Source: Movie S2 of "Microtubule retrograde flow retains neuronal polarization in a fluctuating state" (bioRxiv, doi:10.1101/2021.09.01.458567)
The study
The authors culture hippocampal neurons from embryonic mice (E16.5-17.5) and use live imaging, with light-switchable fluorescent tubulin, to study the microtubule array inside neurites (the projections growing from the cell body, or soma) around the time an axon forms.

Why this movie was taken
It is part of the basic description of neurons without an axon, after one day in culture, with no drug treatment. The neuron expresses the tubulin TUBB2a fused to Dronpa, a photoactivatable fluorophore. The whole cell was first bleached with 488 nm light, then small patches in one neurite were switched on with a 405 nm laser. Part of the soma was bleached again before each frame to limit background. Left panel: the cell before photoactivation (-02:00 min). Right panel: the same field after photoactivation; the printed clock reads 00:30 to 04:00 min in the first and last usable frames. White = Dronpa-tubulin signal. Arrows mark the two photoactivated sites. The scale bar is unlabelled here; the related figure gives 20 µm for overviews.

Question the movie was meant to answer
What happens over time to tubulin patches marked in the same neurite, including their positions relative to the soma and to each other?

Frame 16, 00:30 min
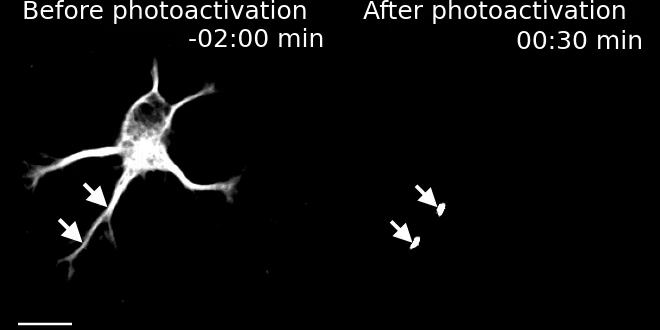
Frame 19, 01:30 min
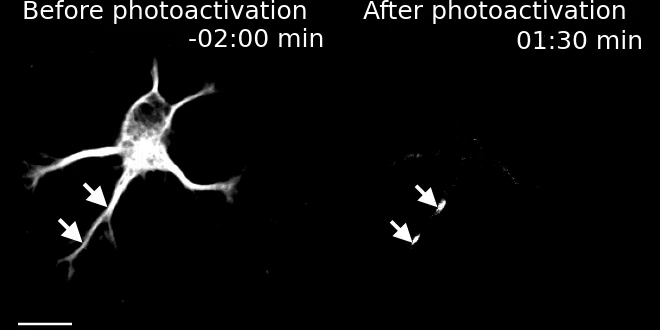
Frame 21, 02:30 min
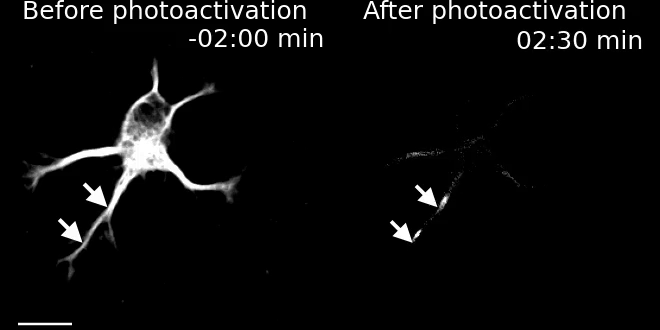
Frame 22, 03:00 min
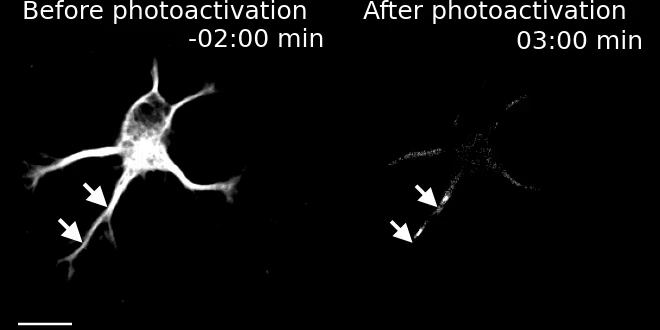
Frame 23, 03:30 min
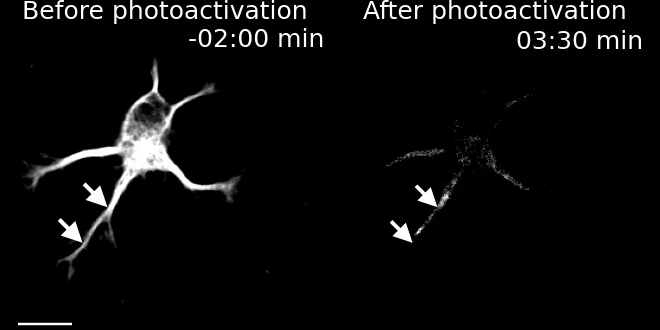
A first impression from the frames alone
Two sites about 16 µm apart move somaward by the same distance with almost no change in spacing. Seen: by 03:00 each patch core has moved about 4 µm toward the soma (if the bar is 20 µm), and the spacing stays within the reading error. The thick unmarked neurite keeps its position from 02:00 to 03:30, so whole-cell or stage drift is unlikely. Inference: over this length the shaft array behaves as one linked body that is neither compressed nor stretched. That excludes a fixed array and independent sliding at the two sites. Neurite retraction remains possible because the tip is dark.

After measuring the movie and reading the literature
Two tubulin marks drift inward together, as reported
In one young nerve cell, two glowing tubulin marks about 8 µm apart in the same branch move about 2 µm toward the cell body nearly in step, which is the result this movie was published to show; the first reader's distances are twice too large because the unlabelled scale bar is about 10 µm, not 20 µm, and the printed clock appears to run at half the true interval.

What cannot be tested comes first: the marked neurite's tip is dark, so its retraction is open, and there is only one neurite with two marks (1 cell).

The neuron is one day old and has no axon. Two tubulin patches were switched on along one neurite. Up to frame 22 both bright cores move somaward together: 10.6 px distal, 11.1 px proximal, spacing 42.6 to 43.0 px, averaged over 18 tracker settings. The tracker is able to see a mismatch: when the proximal patch alone was displaced by 1-3 px, the error was recovered within 0.1 px. Two measurements go the other way. In frame 23, and in frame 22 when dim signal is counted fully, the proximal mark lags and spacing falls by about 6%. Recovering background and dim signal left at that site could cause this, but real slight compression is not excluded.

The reader's numbers are off. The cell appears in Fig. 1F with labelled bars; patch spacing puts the movie's bar at 10.1 µm, and cell width at 10.4-11.4 µm. Spacing is about 8 µm and travel about 2 µm. Methods give one image per minute, and the figure's 2:30 and 5:30 panels match by shape the frames stamped 01:30 and 03:00. Speed is about 0.4 µm/min, ordinary here (mean 0.53). The '04:00' image repeats 03:30.

Drift is a poor explanation: the two unmarked neurites tested shift about 1 px in opposite directions relative to the before panel, against 10 px for the patches. In Movies S1 and S3, 3 of 3 non-axon patches also move somaward, while the one axon patch moves only about 1.7 px. Neither movie marks two sites in one neurite.

Connected motion is the best reading, but a single pair cannot exclude independent speeds: with assumed spreads about one independent pair in ten would match this well. The authors' 44 cells carry the argument, with outliers to about 150%. The published version reports distal patches 12.5% faster on average, so the array is not strictly rigid. Mechanical linkage is inferred, not shown here.

Nothing is new. The preprint says the patches moved synchronously, 'keeping a constant distance to each other', and cites this movie; a companion paper reports the network moving as a whole. The practical point is a caution: take speeds from the figure and Methods, not from this movie's bar and clock.

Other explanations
1) Neurite retraction carrying the shaft inward: about 10% as the main cause here. Its test, tip position, cannot be run in this movie. Against, in other cells only: Fig. S2C shows flow in neurites that grow or hold length.
2) Stage or cell drift: about 2%. Unmarked neurites move about 1 px, in opposite directions, vs the before panel; patches move about 10 px.
3) Two sites sliding independently at similar speeds: about 5%, not excluded by 1 pair. In a simulation with assumed spread (SD 0.25-0.36), 9-12% of independent pairs differ by 11% or less. Support against it comes from stepwise matching here and from the authors' 44 cells.
4) Uneven bleaching or Dronpa recovery mimicking motion: about 2% for the cores. The distal site empties from 240 to 3.5 and both edges of the distal patch advance. Recovery does affect the proximal patch's dim tail and late frames.
5) Wholly fixed array: excluded for 2 of 2 bright cores; not for the dim signal at the proximal site.
The rivals can coexist, so these figures are approximate.

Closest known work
Nearest: PMC9635824 (Schelski & Bradke 2022, Sci Adv; passages opened), the published version: same experiment and movie S2, 'similar distance between each other', distal patches on average 12.5% faster, and faster patch dispersal after latrunculin A. Its fig. S3 was read about in text, not seen. Nothing in the finding remains new against it.
PMC9635826 (companion, Sci Adv 2022; passages opened): photoactivated tubulin in rat hippocampal neurites; network 'moved as a whole', retrograde and anterograde. Differs in species and in its Kinesin-1 focus.
PMC5544698 (Sci Rep 2017; only the search abstract): bulk forward microtubule translocation in chick and Aplysia neurites; opposite direction.
PMC3823856 (PLoS One 2013; only the search abstract): coherent forward translocation, Aplysia and chick, tested in Drosophila.

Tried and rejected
2-D cross-correlation of speckled unmarked neurites was unstable. A first ridge tracking failed its synthetic-shift control because an arrow was in the box; the clean box recovered the shifts. The first kymograph cut off the distal patch's trailing edge; the axis was extended. Frame 23 is kept as contrary evidence but not used for the main number, since the proximal patch has spread into background. Automatic S1 tracking lost the right-hand patch after frame 37.

